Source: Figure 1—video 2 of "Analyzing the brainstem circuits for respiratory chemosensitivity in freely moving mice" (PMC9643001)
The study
The authors image calcium in brainstem breathing nuclei of adult mice, using GCaMP6, an implanted GRIN lens and a head-mounted mini-microscope, mostly in awake animals breathing raised CO2.

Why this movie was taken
It is a control for movement artefact. A urethane-anaesthetised mouse with GCaMP6s (synapsin promoter; brighter when calcium rises) in neurons of the retrotrapezoid nucleus (RTN) received intraperitoneal kainic acid (8 mg/kg), a dose intended to cause electrographic seizures without behavioural ones. It is a screen capture of analysis software. Top right: filtered fluorescence image, with hand-drawn regions around cells (full field 900 x 650 µm). Top left: fluorescence traces of six regions (C00, C01, C02, C08, C10, C11), in the same red or turquoise as their outlines. Bottom left: breathing trace from whole-body plethysmography. Bottom right: video of the mouse. The orange vertical line is the current time; axes are in seconds of the recording file, not time since injection (imaging was in alternate 5 min periods). The displayed time runs from about 2320 to 2380 s.

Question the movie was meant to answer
Does fluorescence in RTN cells change in an anaesthetised mouse after kainic acid, with what time course, and how does it relate to breathing and body movement?

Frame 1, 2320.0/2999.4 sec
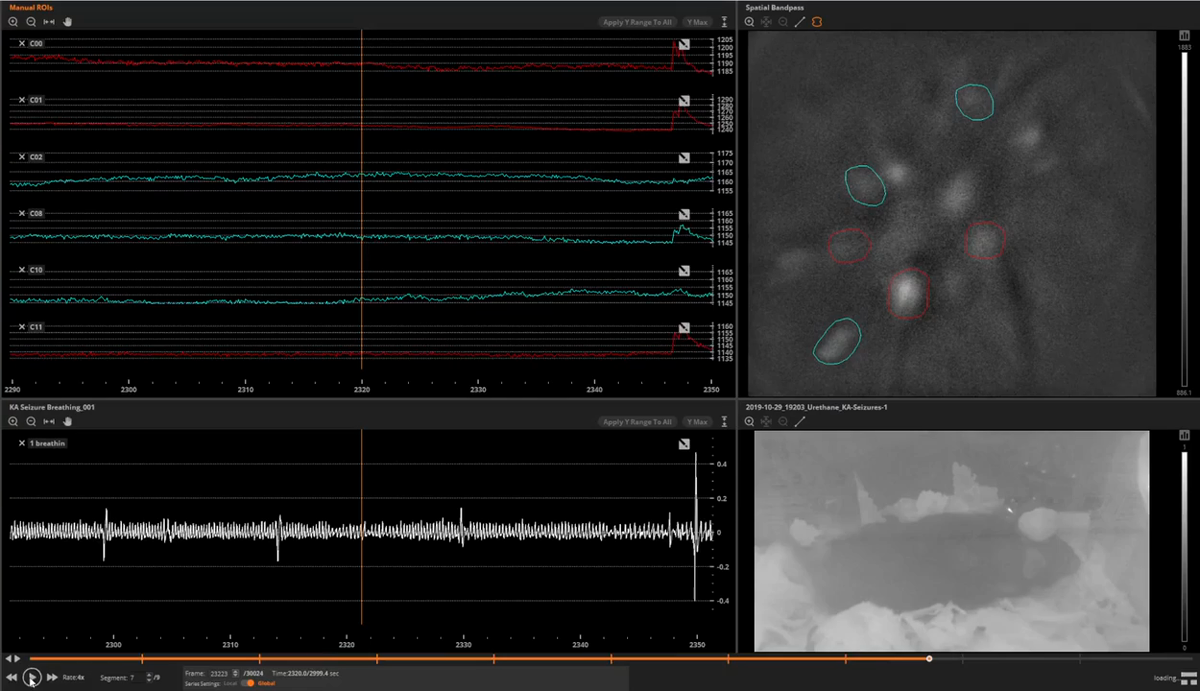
The retrotrapezoid nucleus (RTN) lies near the ventral surface of the medulla. Other work shows that its core glutamatergic neurons respond to CO2/H+, in part through the potassium channel TASK-2 and the proton receptor GPR4, and excite the respiratory rhythm and pattern circuits [PMC11376338]. The synapsin promoter labels neurons generally, so the outlined cells need not all be chemosensory. Kainic acid activates kainate and AMPA receptors and can drive seizures from forebrain networks such as hippocampus. The test is whether such activity reaches RTN neurons while urethane suppresses behaviour, so that a calcium rise can be separated from tissue motion.

At 2320 s the RTN neurons are in a quiet baseline: GCaMP6s in all six cells shows only small, slow drifts that differ between cells (C10 is beginning to creep upward). Some cells already glow brightly, but resting brightness also depends on expression and focus, so it does not by itself mean firing. The mouse lies on its bedding and breathes about three times a second. Larger deflections have come about every 15 s. In urethane-anaesthetised mice sighs average well under one a minute [PMC3728022], so some of these may be twitches rather than sighs. The calcium traces show no clear response to them.

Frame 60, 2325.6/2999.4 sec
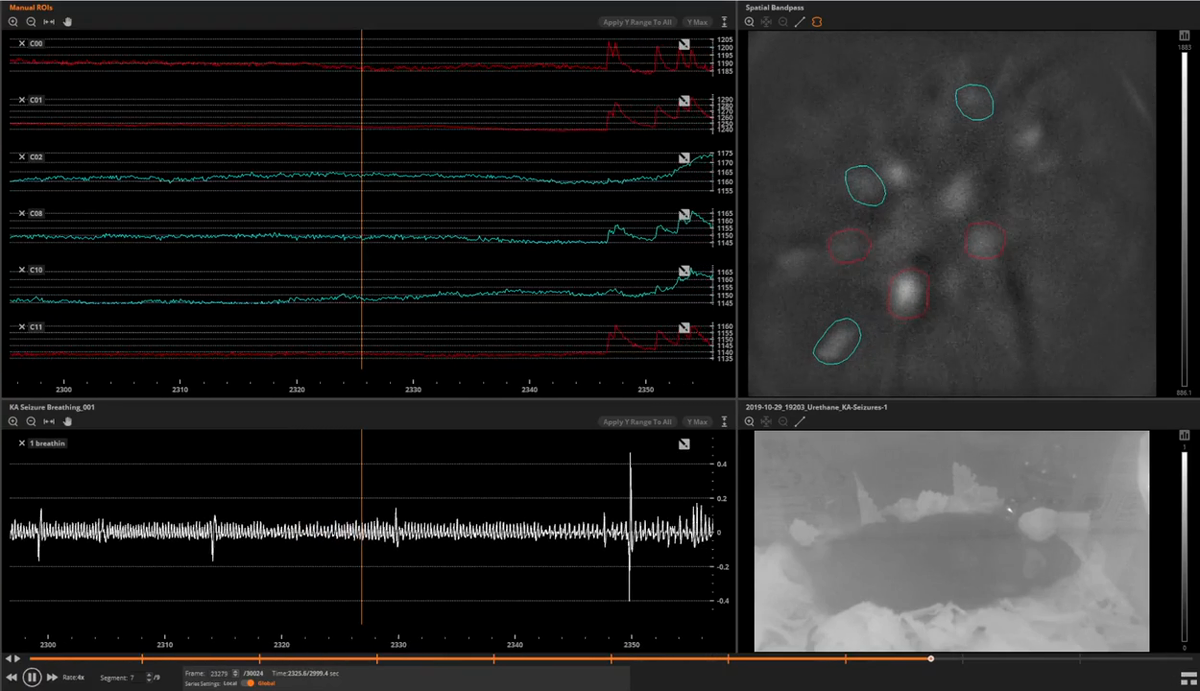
The RTN neurons stay in their quiet state through 2325.6 s. GCaMP6s shows only slow drift in the six cells, the tissue under the lens does not shift, and unoutlined bright cells hold their brightness too. Whatever kainic acid is doing in the forebrain, no calcium event has reached these cells yet.

The respiratory network runs fast and evenly, at about 3.4 breaths a second. The only body movement is the slight rise and fall of the back that goes with breathing. This breathing motion leaves no mark on the calcium traces, so ordinary ventilation neither moves the imaged tissue enough to mimic a signal nor brings a breath-locked calcium rise that GCaMP6s can resolve here. With breaths only 0.3 s apart, the indicator would blur firing locked to single breaths into a steady level, so a weak respiratory rhythm in these cells is not excluded.

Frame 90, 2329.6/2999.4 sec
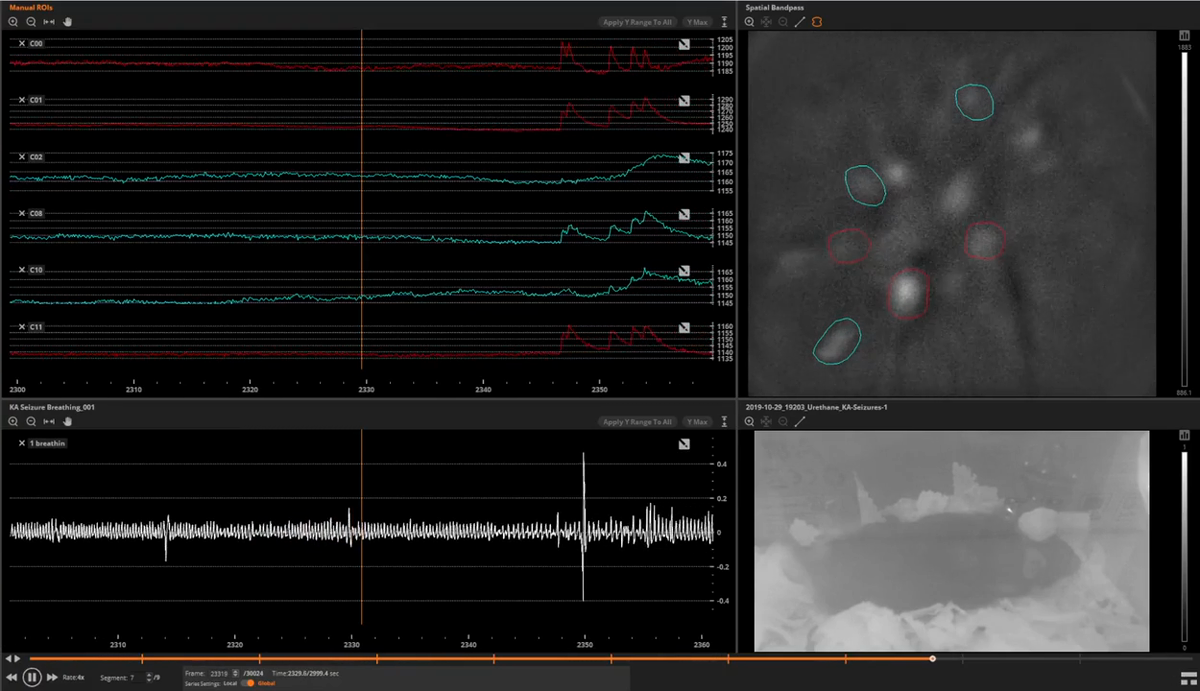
The RTN neurons remain at baseline through a brief respiratory disturbance. About a second before the cursor the mouse makes one sharp breathing deflection, probably a sigh or a twitch, and GCaMP6s in all six cells stays flat apart from slow drift. The effort or reflex behind this deflection therefore does not recruit these cells detectably.

It is only a limited test of movement artefact. The tissue under the lens does not visibly shift with it, although the displayed image refreshes only about every 0.4 s and could miss a very brief jerk. Flat traces here show that a breathing deflection alone does not create a signal; they do not show what a real displacement of the brain would do. Breathing continues at about 3.3 breaths a second, slightly deeper around the deflection than before it, and the body otherwise lies still.

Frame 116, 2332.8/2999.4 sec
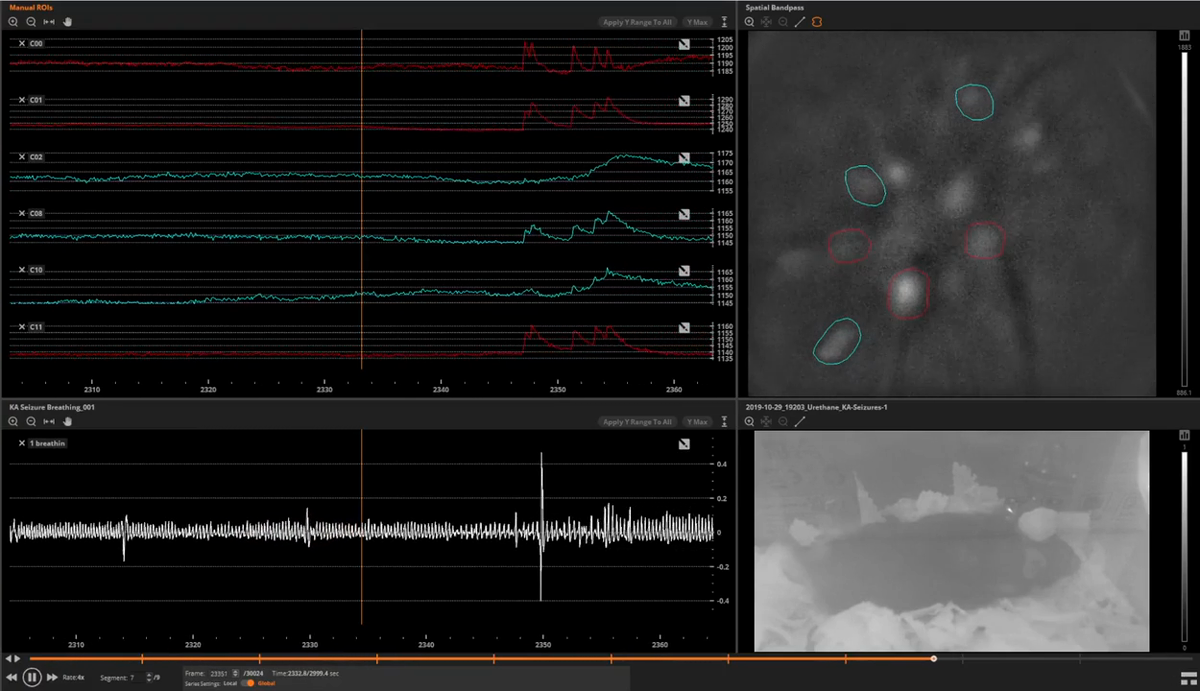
The RTN neurons remain at baseline through 2332.8 s. GCaMP6s in C00, C02, C08 and C11 is nearly flat, while C10 continues its slow upward creep. Only this one cell of the six is clearly rising, and it has no steep steps, so this looks like a local change in resting calcium or background rather than network recruitment.

Breathing has settled again after the sharp deflection, at about 3.6 breaths a second and slightly shallower than during it. Rhythm and calcium therefore both return to a steady state, with no sign that the deflection started anything in the RTN. The body and the imaged tissue stay still.

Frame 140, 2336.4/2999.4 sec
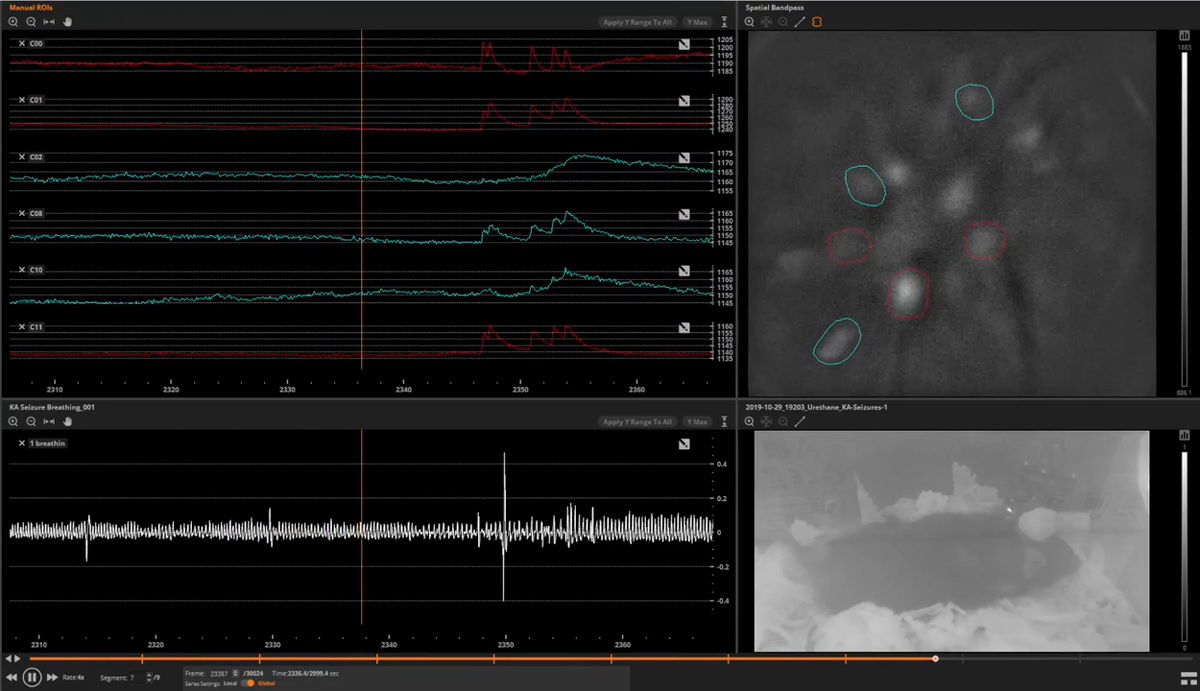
The RTN neurons remain quiet through 2336.4 s. C10's GCaMP6s still creeps up while C01 and C08 begin to sink slightly. Opposite drifts in neighbouring cells do not suit one common drive or one common loss of light; they probably mix slow changes in resting calcium with small differences in bleaching or focus.

The mouse's back visibly rises and falls during these seconds, by less than a hundredth of its body length. Breathing runs at about 3.6 breaths a second, faster than the video is refreshed, so this slow swell is probably an aliased view of ordinary breaths rather than a slow body movement. The cells keep their positions and brightness while it happens. Normal chest movement therefore reaches the brain weakly, if at all, and is not producing calcium signals.

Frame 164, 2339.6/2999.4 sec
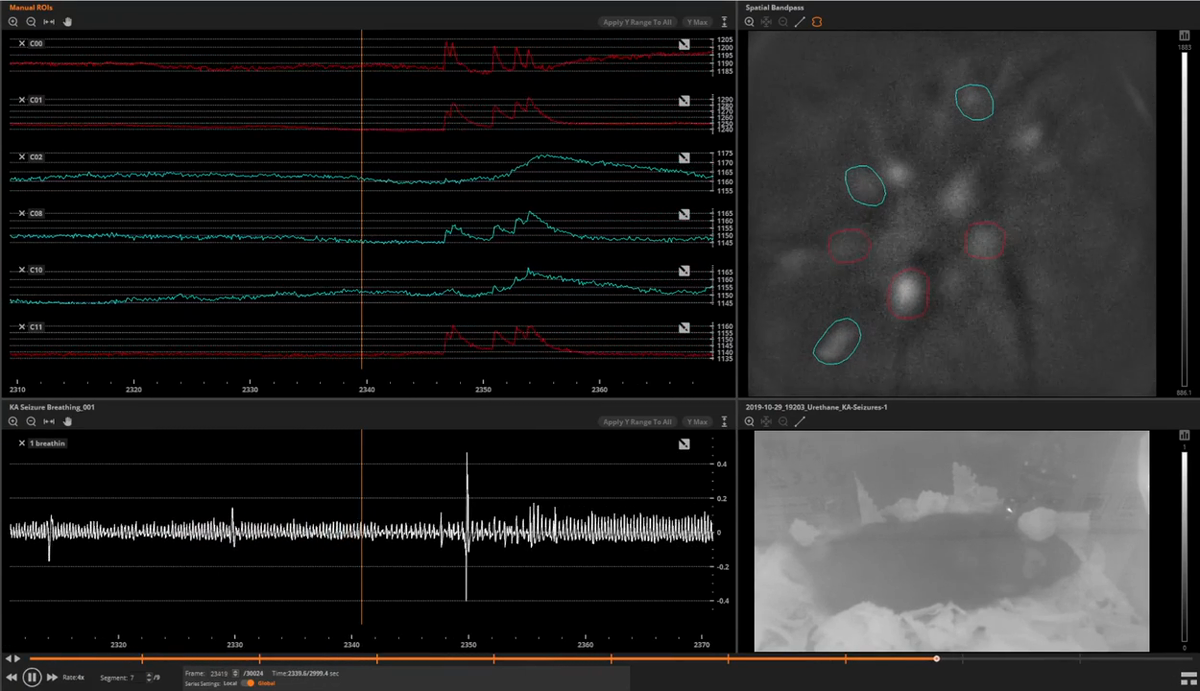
The RTN neurons remain at baseline through 2339.6 s. C10's slow upward creep has levelled off, while C01, C02 and C08 drift slightly down. These opposing drifts give no sign of a shared build-up of calcium across the group, although GCaMP6s can miss subthreshold depolarisation or sparse spiking, so hidden changes in excitability are possible.

The rhythm generator is also steady: breaths come about 3.4 times a second with no loss of size. One brief rise of the back is seen, again no larger than a normal breath. So far neither the respiratory output nor the RTN sample shows that kainic acid has disturbed the brainstem.

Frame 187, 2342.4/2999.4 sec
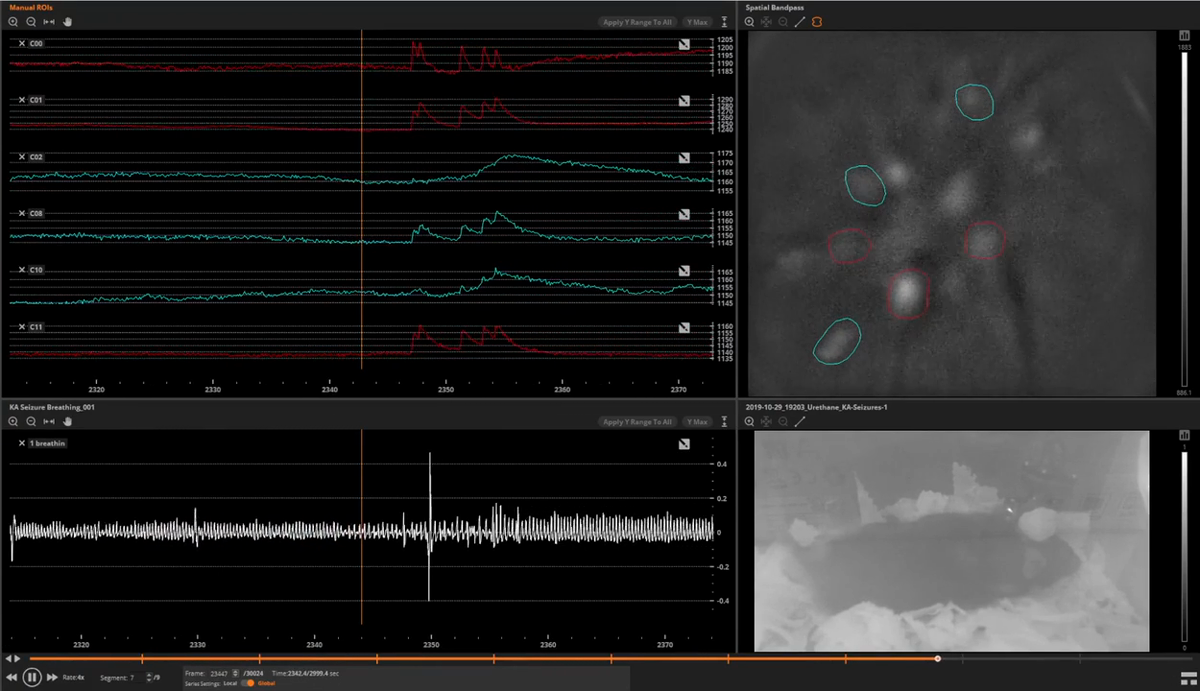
The breathing network changes state before the RTN neurons do. From about 2341 s the breaths spread out, from about 3.4 a second towards 2.4, with one particularly long gap just after 2341 s. Breath size dips only briefly, so this is mainly a slowing of the rhythm and not a failing effort. GCaMP6s in the six cells shows no matching step, only slow drift.

Seizure-related input may be reaching rhythm-generating circuits while these RTN cells remain silent; in patients, amygdala seizures and stimulation can suppress breathing [PMC10721319]. A spontaneous switch of brain state under urethane is another possibility, but in mice the mean breath period differed by only about a tenth between such states [PMC3728022], and here it lengthens by about 40%. A mild loss of chemosensory drive is not visible in these cells, whose fluorescence does not fall when breathing slows.

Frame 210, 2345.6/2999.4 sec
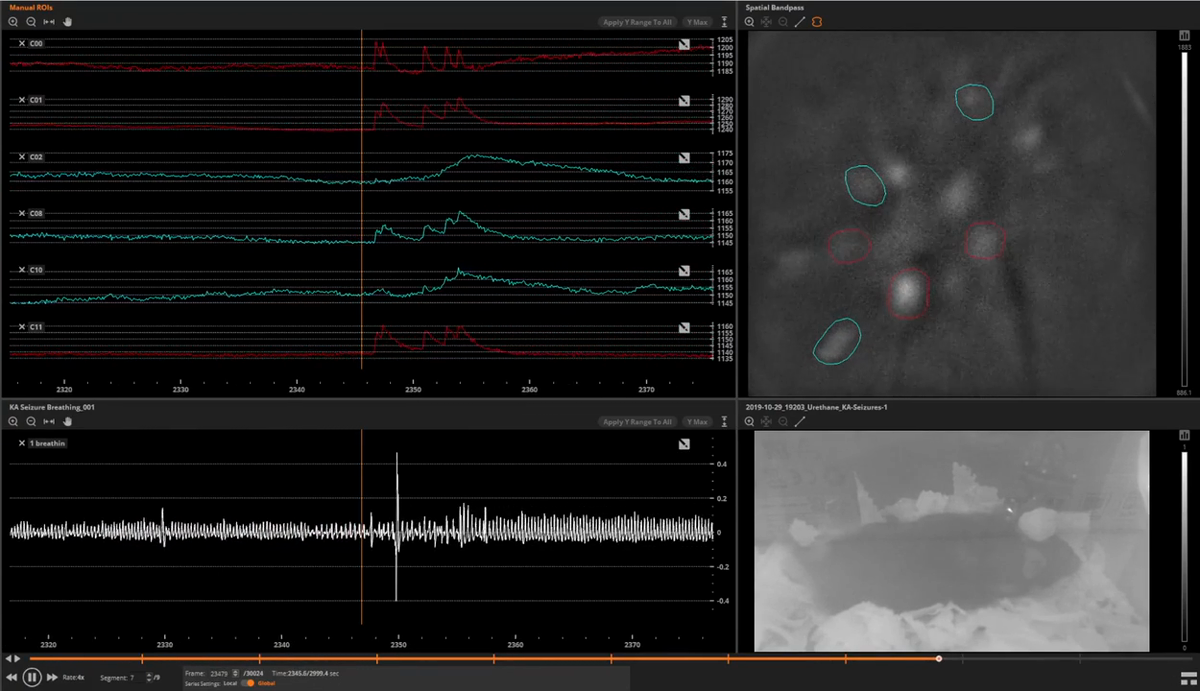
The slow breathing persists while the RTN neurons stay quiet. Breaths come about 2.5 times a second, each about as large as those of the faster rhythm before 2341 s, so ventilation has fallen mainly through rate. GCaMP6s in all six cells shows no ramp or step up to 2345.6 s, and neither the body nor the imaged tissue moves.

The order is informative. The respiratory rhythm has been altered for over four seconds with no detectable calcium change in this sample, and the lead survives the offset of about 1.25 s between the two displayed time axes. These RTN cells are therefore unlikely to have triggered the slowing by bursting, though a loss of very low-rate firing could escape the indicator. Slower breathing should also let carbon dioxide rise gradually, a stimulus that chemosensory RTN neurons could later meet; gas levels are not recorded here.

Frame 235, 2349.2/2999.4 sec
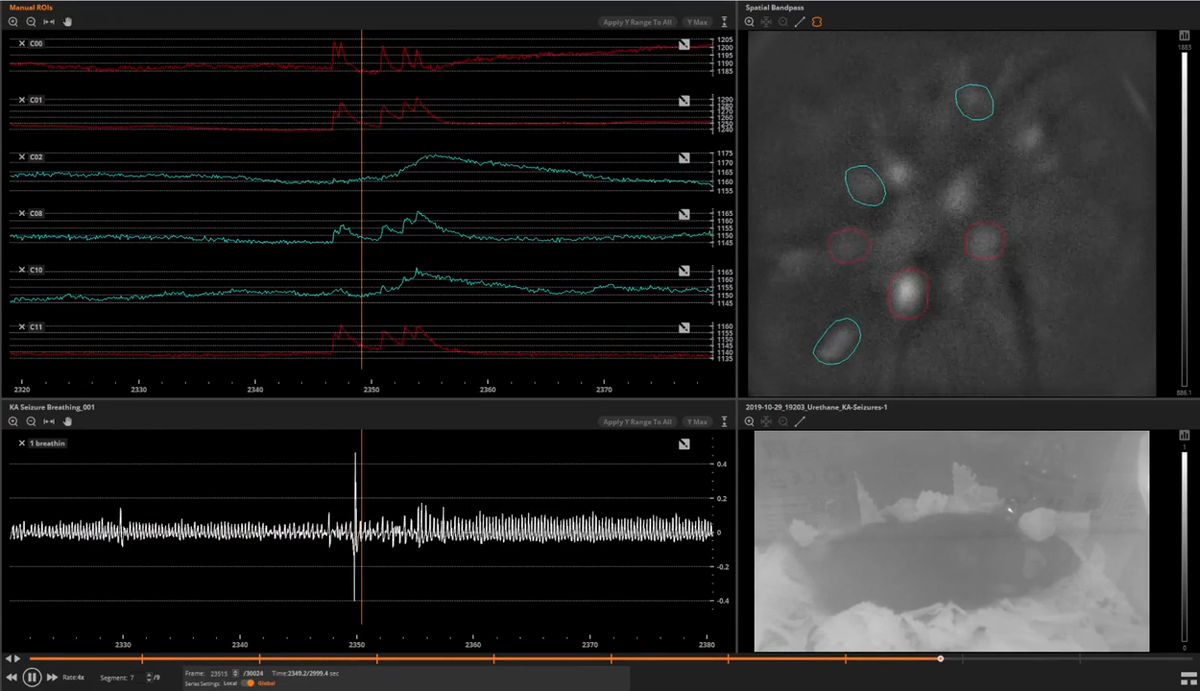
The first burst sweeps through a subset of RTN neurons. GCaMP6s in C00, C01, C11 and, more weakly, C08 climbs from about 2346.7 s in two steps half a second apart, then decays over about two seconds. An unoutlined bright neuron beside C08 flares with them. The shared double onset suggests two closely spaced volleys of common excitatory drive, probably seizure-related. C10 takes only a trace of it and C02 almost none, so recruitment is selective or some cells respond too weakly to detect.

Tissue motion is present but does not explain this. All landmarks shift by roughly 4 µm for under half a second at the onset, then settle about 1.5 µm from where they began. Shifting the resting image by that amount would change the responding cells by at most about a sixth of their rise, and two bright non-responding neurons barely change. A change of focus is not ruled out as directly.

By cursor alignment a small breathing deflection leads the first step by about 0.3 s, so one drive may reach motor circuits and RTN. The huge deflection near 2348.6 s falls during the decay and adds no step. C00 has already dipped below baseline.

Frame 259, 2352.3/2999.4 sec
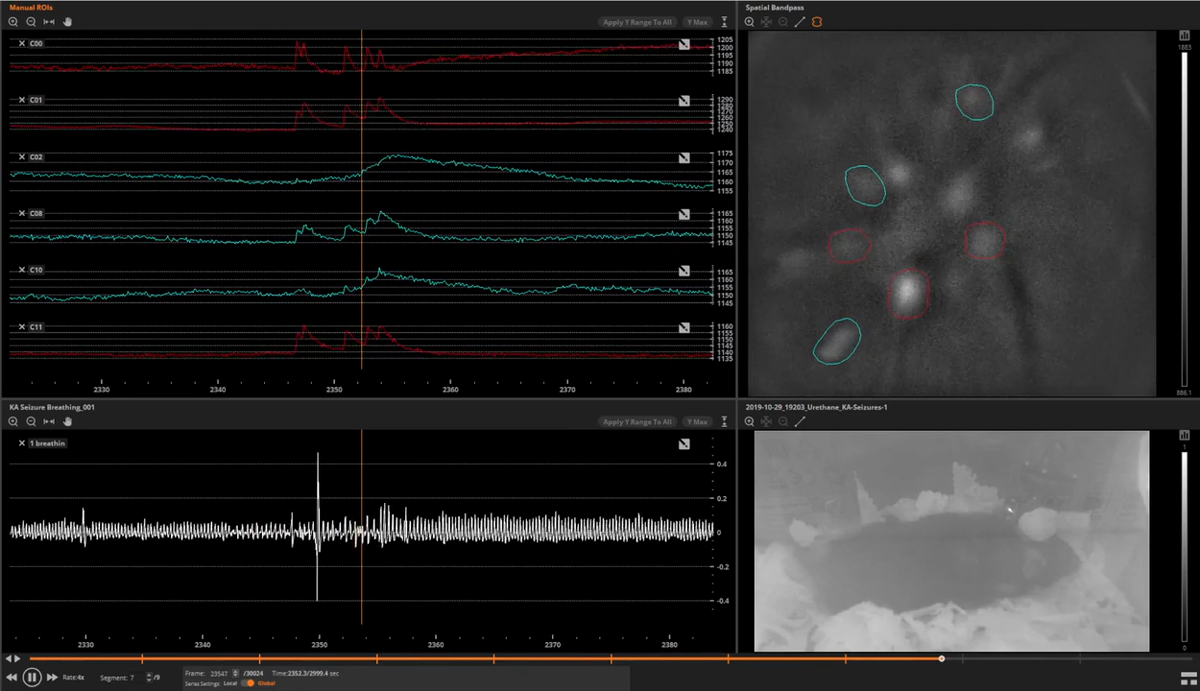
A second burst fires the same RTN neurons: GCaMP6s in C00, C01, C11 and C08 climbs steeply together just before 2351 s, then falls over the next second or so, and the unoutlined neuron beside C08 joins again. Repeated membership and timing strengthen the case for a shared, intermittent drive, probably seizure-related. This burst also reaches further. C10, which showed only a trace of the first burst, takes a clear small step, and C02 climbs smoothly. Stronger input or summing of successive bursts could explain this spread, as could neuropil light in C10.

The respiratory rhythm is still slow, at about 2 to 2.5 breaths a second, but breaths are now somewhat deeper than before the bout, and one enlarged breath falls at about the time of the calcium rise. Slowed rhythm with stronger effort suggests that several brainstem circuits are affected.

The body hardly moves, and the tissue keeps its small offset with no jump as large as at the first burst. The second burst matches the first with less displacement, so calcium does not scale with motion.

